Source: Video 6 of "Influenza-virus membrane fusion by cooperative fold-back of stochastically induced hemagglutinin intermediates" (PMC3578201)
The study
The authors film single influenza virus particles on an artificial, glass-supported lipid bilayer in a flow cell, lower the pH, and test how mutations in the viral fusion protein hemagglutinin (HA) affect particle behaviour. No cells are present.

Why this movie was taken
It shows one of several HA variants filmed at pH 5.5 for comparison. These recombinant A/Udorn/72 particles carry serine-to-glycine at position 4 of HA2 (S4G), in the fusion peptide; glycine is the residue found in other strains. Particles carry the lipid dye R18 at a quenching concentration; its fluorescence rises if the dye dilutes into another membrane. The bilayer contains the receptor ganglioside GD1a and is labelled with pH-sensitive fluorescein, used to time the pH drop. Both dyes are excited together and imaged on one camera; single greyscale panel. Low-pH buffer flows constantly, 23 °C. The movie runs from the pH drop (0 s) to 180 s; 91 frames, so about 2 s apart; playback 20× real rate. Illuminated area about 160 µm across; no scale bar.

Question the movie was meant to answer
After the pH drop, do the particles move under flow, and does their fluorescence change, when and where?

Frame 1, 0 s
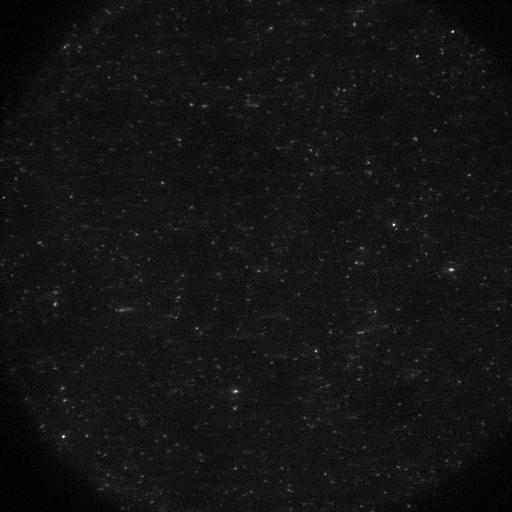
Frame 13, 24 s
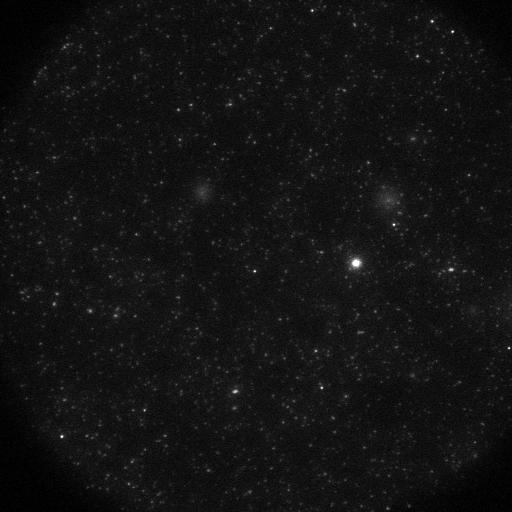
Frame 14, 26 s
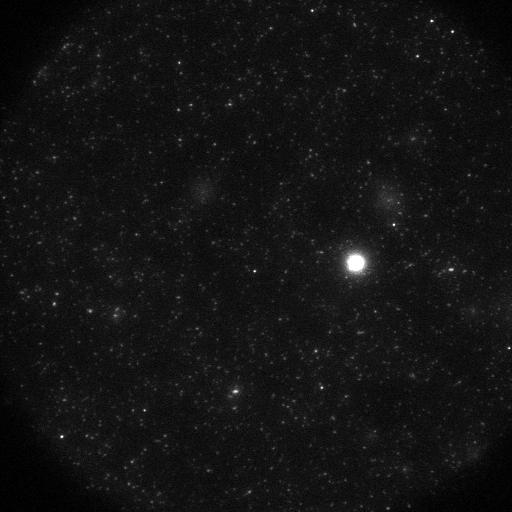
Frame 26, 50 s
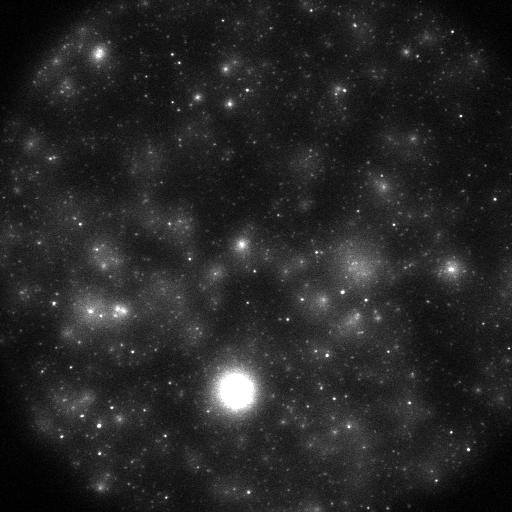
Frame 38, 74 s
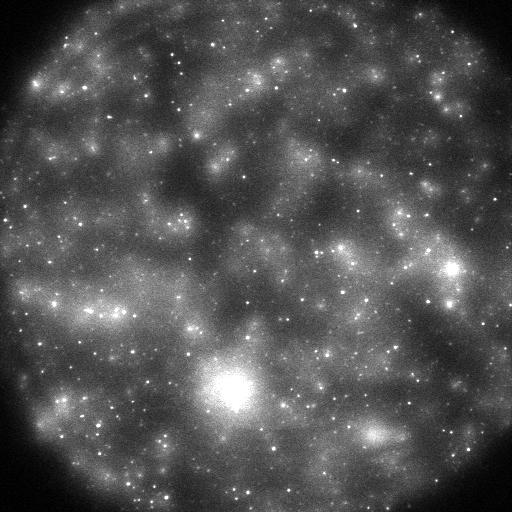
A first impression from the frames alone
Arrest is fast but lipid mixing is several-fold delayed: S4G separates capture from merger. Seen: flow streaks thin by 4 s and are nearly gone by about 10 s. Only about three dye clouds or flashes appear by 26 s, and flaring is busiest at about 50-70 s. Known: arrest is usually read as HA engaging the target membrane, and hemifusion needs several neighbouring HAs to fold back. Inference: a few engaged HAs may be enough to stop a particle, while a variant with a slower per-HA peptide release would strongly delay assembly of the full neighbour group. The mutation would then stretch the arrest-to-hemifusion interval far more than the arrest time. Against the wild-type Udorn movie described in the notes, S4G is slower. If this holds, a pocket residue sets the fusion rate without changing the fold-back machinery.

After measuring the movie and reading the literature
Flu particles stop quickly, merge much later
After acidification, flu particles carrying one hemagglutinin change stop drifting within about ten to twenty seconds but mix their lipids with the target membrane only about a minute later, which the source paper itself measured and explained.

Three tests cannot be run here: there is no second S4G movie, no neutral-pH S4G movie, and no resolvable arrest time for Udorn wild type. Cause and mechanism therefore rest on the paper.

What is seen is clear. In the one S4G movie, particles are streaked by flow at the pH drop and the streak index reaches zero by 8 s. Of 1007 final positions 31% are filled from the start and the rest at a mean of 8.8 s, or 12.4 s with a wider window. Only 7 of 687 detected dye-release events fall by 26 s, and the peak is at 50-80 s. Within 60 s, 54% of particle positions score against 3% of empty ones; saturation and noise make later times less reliable.

One of five other movies, X31 wild type, repeats the pattern: 44% of its 8-10 s spots are present at 0 s and 81% by 6 s, against 46% and 81% for S4G. Udorn wild type and G4S-X31 are 91% and 86% still at 0 s, D112A-Udorn is likewise mostly still, and all three flare sooner. The neutral-pH movie shows no gradual arrest but no clear streaks either, so it says little.

The best explanation is the authors'. A few peptides inserted anywhere hold the particle; merger waits for several neighbours. They name arrest as an intermediate, tabulate S4G arrest at 9 s, plot S4G hemifusion near 84 s against 35 s for Udorn, and simulate the neighbour rule. I viewed every figure and figure supplement.

The reader's stronger claim, that the mutation stretches merger far more than arrest, holds only in seconds. The paper finds one shared rate-limiting step. My own wait ratios, 5.7 for S4G and 7.8 for X31, are less equal than the published 9 and 10, and my gamma fits scatter too widely to test step number. My variant contrast also shrinks when every movie is cut at 88 s. None of this shows merger being slowed more in proportion, and X31 shows that the separation is not special to S4G.

One loose end is that uniform scaling predicts about 73% of Udorn particles arresting after 1 s, whereas 91% are already still. The Methods offer neutral-pH release or arrest before motion, and PMC4755761 raises poorer Ser4 insertion. These movies cannot choose. The finding is real, but it is the paper's own result, so I score it low.

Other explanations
1) Slack flow explains the stop: about 3%. For: flow speed is not measurable from this field, and the neutral movie is a weak control (persistence flat at 0.88-0.92, no clear streaks). Against: constant flow in Methods; irreversible arrest after reneutralisation in the paper; I did not open those movies (2, 3).

2) Blur or defocus at 0 s: under 2%. Against: sharp static spots and one-directional streaks in the same frame.

3) Late pH arrival or dye threshold: under 5%. Against: t0 comes from fluorescein loss, background is flat at 18 from 6 s, three other variants flare sooner.

4) Ser4 also alters insertion or allows release before the pH drop: about 30% as a contributor. For: if arrest simply scaled with the 2.05-2.4-fold hemifusion change, about 73% of particles should arrest after 1 s, yet 91% of Udorn WT spots are present at 0 s. The authors offer neutral-pH release and arrest before motion begins; the 2015 paper suggests less efficient Ser4 insertion. Testing it needs pre-drop S4G and Udorn movies, which are not available.

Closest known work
PMC3578201 (opened; source): same variant, movie, measurement and explanation; it says arrest and hemifusion share the rate-limiting step, where the reader stresses hemifusion. PMC4755761 (opened in part): follow-up by two of the authors, restates pocket release as rate-setting, reanalyses X31 and Udorn-S4G data, adds unproductive HAs and possible poorer Ser4 insertion. PMC3386277 and PMC3407899 (not opened, abstracts only): peptide simulation and review. Nothing in the reader's finding is left as new.

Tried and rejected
Whole-field event detector, thresholds 8-16: early counts inflated by arrivals, late counts by noise. Arrest-versus-lag correlation: rho -0.29 (S4G) and -0.21 (X31), both statistically significant and contrary to the paper's Figure 2 (uncorrelated); arrest error enters both terms, so I draw no biology from it. Gamma N from my fits ranged from 1.4 to 5.5 across these four movies and their subsets, so I cannot confirm 'same number of steps' independently. In Udorn WT 41 of 47 'mobile' spots sit at the window end and are probably detection noise. By 26 s X31 gives 56 early events against 7 for S4G, part of which may be arrivals. D112A-Udorn was scored only for presence and whole-field events.

